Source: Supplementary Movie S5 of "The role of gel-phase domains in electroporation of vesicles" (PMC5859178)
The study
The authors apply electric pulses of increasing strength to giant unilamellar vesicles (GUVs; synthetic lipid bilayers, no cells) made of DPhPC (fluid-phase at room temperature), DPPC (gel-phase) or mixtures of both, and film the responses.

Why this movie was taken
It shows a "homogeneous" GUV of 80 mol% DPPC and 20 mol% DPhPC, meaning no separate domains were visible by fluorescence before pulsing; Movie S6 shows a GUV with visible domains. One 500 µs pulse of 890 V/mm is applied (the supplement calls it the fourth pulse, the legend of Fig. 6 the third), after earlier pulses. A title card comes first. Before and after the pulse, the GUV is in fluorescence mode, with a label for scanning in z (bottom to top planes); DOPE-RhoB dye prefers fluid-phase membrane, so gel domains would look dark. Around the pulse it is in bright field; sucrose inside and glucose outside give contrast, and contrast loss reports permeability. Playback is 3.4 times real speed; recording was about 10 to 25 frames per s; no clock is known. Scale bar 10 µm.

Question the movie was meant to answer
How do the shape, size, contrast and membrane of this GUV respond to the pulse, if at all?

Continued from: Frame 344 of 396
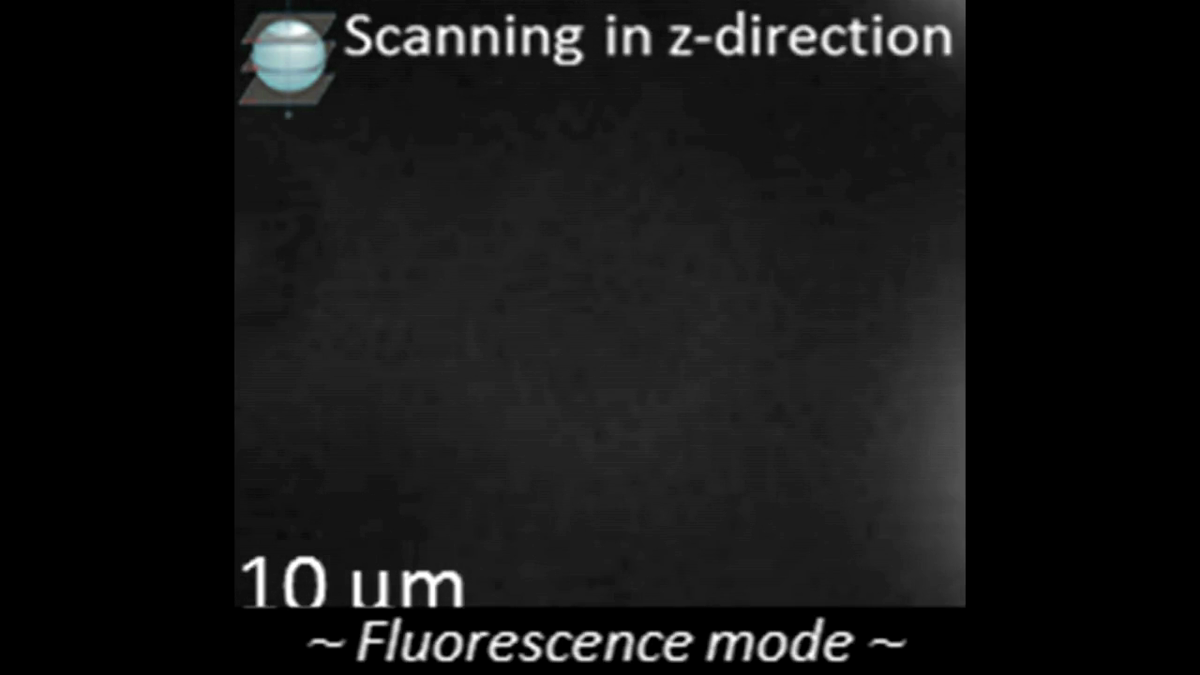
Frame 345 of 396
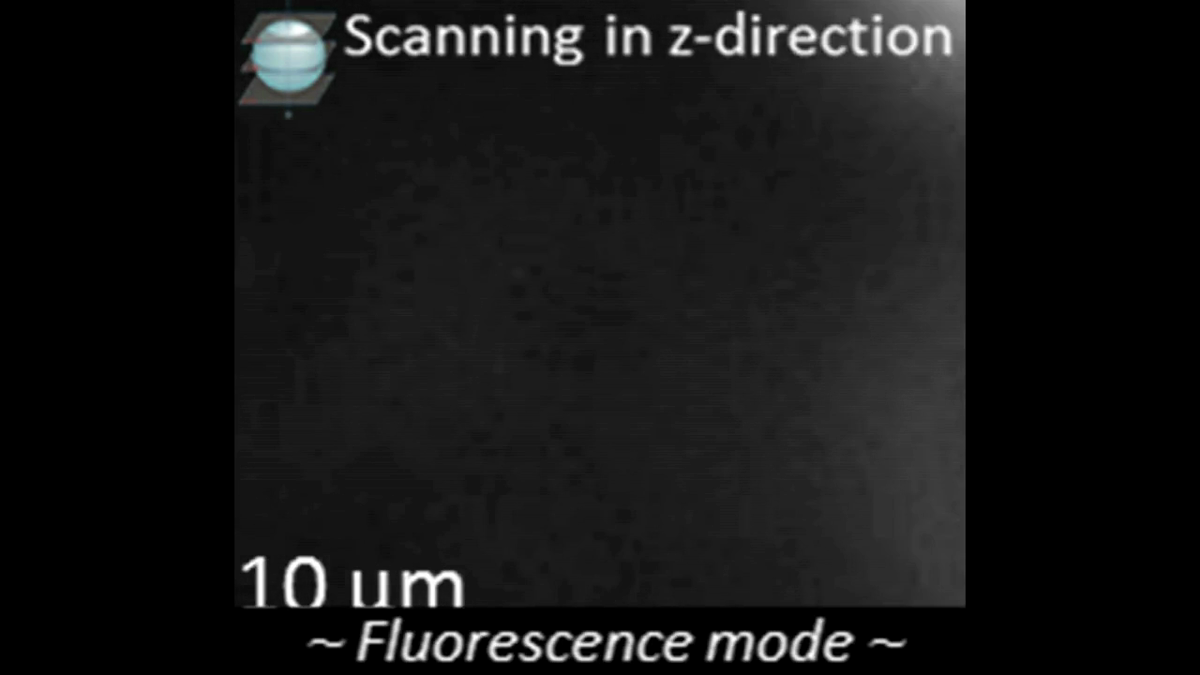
The vesicle shows no change that can be attributed to its membrane, because no part of the shell is in focus. The focal plane still lies beyond the cap, and only diffuse DOPE-RhoB light remains. In this single step the haze where the vesicle lay becomes slightly weaker, while the glow of out-of-view neighbours spreads in from the side and corner. Such a shared, abrupt redistribution fits another jump in focus better than lipid moving or the shell breaking up. The fine dark mottling is compression noise in a dim image, not gel domains.

The scan so far has run from the folded flanks to one nearly round cap, so the opposite cap has not been examined since the pulse. If the focus now returns from that side, it would test my idea that both vertical caps, where induced voltage should be near zero, escaped the creasing. A creased second cap would instead suggest that buckling spread beyond the porated poles.

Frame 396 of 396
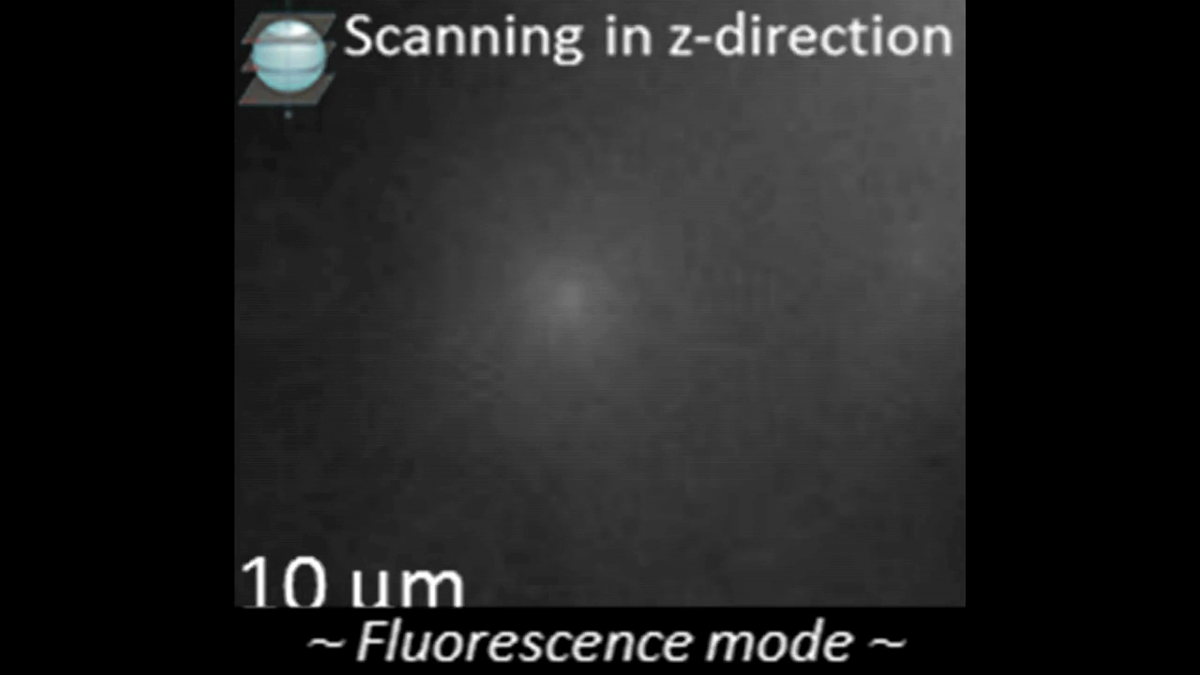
The pulsed shell keeps its folds on the electrode-facing flanks, and this scan, which crosses the whole vesicle, finds both vertical caps largely spared. The focus first returns through the cap already examined: the same neighbour sharpens beside it, a soft spot opens into a ring, and the notch reappears by about 18 µm across. Deeper in, one flank shows several small creases with a shallower step opposite, then the long facet, the narrower notch and finally a smooth, straight facet. Beyond the equator the facet fades, and by about 17 µm across the ring is nearly round. It shrinks through about 11 µm to one soft spot, the second cap. That supports buckling driven by poration at the field-facing poles, although blur near the caps could hide shallow creases.

DOPE-RhoB stays continuous, with no resolved hole or dark gel patch. Small dyed particles outside are not visibly shed.

Overall, the pulse opened the poles, lost the sugar contrast, and left a smaller cross-section with wrinkles lasting more than a minute, probably because stiff gel lipid prevents rounding. Whether nanometre-scale pores remain open cannot be told.

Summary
The vesicle is a closed bilayer of mostly gel-forming DPPC, with no proteins or cytoskeleton. Before the pulse it was round, about 13 µm in radius, with continuous DOPE-RhoB and no resolved domains in the planes scanned (frames 42–115). It held its sugar contrast in bright field (117–158). At frame 159 the pulse opened both field-facing poles, over about 5 µm on the negative-electrode side and 2 µm on the positive side, and left the shell about 3% longer along the field. By frame 211 the gap toward the positive electrode had closed optically, while the opposite pole stayed flattened. By frame 246 the interior nearly matched the bath and the shell had narrowed along the field axis to about 22 µm. After an unseen minute it carried two persistent wrinkles (261–289). Fluorescence showed folded membrane without a resolved hole, and both caps nearly round (291–396). Probably field-induced voltage opened pores, fluid and sugars exchanged, and stiff gel lipid crumpled rather than rounding up. No clock is available, so times are frame numbers.

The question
The movie answers clearly for shape and contrast, and partly for size and membrane. The round shell stretched slightly, then became flattened and wrinkled and did not recover (158, 159, 211, 246, 261–291). Its width fell from about 26 µm to 20–24 µm, depending on direction, but height was not measured, so volume loss is uncertain. Sugar contrast held before the pulse, remained just after it and was nearly gone by 246, showing lasting permeability. The membrane opened at both poles (159), then appeared continuous but folded, without resolved dark domains (291–396). The movie cannot show whether small pores persisted, and one vesicle with earlier pulses and no unpulsed control cannot establish composition as the cause. In the study's companion movies, a pure DPPC vesicle also lost contrast slowly and stayed flattened on one side, while a fluid DPhPC vesicle shrank but stayed round. Those fit a gel effect, though the pulses differed.

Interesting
First, the two poles responded unequally: the negative-electrode side opened more widely and stayed flat. Without a resting potential, similar voltages are expected. The companion DPPC vesicle also recovered its rim more slowly on the negative side (Movie S2), so polarity may matter as well as chance damage or local packing. I am fairly sure of the asymmetry, not its cause. Reversing polarity on fresh vesicles would test this. Visible pores are themselves notable, because gel lipids have been reported to prevent them through high surface viscosity (PMC6544639).

Second, sugars kept mixing after resolved gaps had closed, probably through smaller pores or cracks. In other work, some charged fluid vesicles also lose contrast after their visible pores reseal (PMC8188222), so gel is not the only route to lasting leaks. I am moderately confident, since openings out of plane could be missed. Adding differently sized fluorescent dextrans at set delays would estimate pore size and lifetime.

Third, the late wrinkles lie obliquely to the original field axis, but a neighbour appears to have turned by about 45° around the vesicle in the same sense, and the flattened axis by 45 to 55°. The shell and its surroundings therefore probably turned together during the unseen minute, which keeps the wrinkles at the porated poles and supports my claim that the caps were spared. I am fairly confident, though the neighbour's identity is inferred and the turn was not filmed. Continuous confocal imaging with a membrane landmark would decide; heating above the gel transition would test whether gel locks the folds.

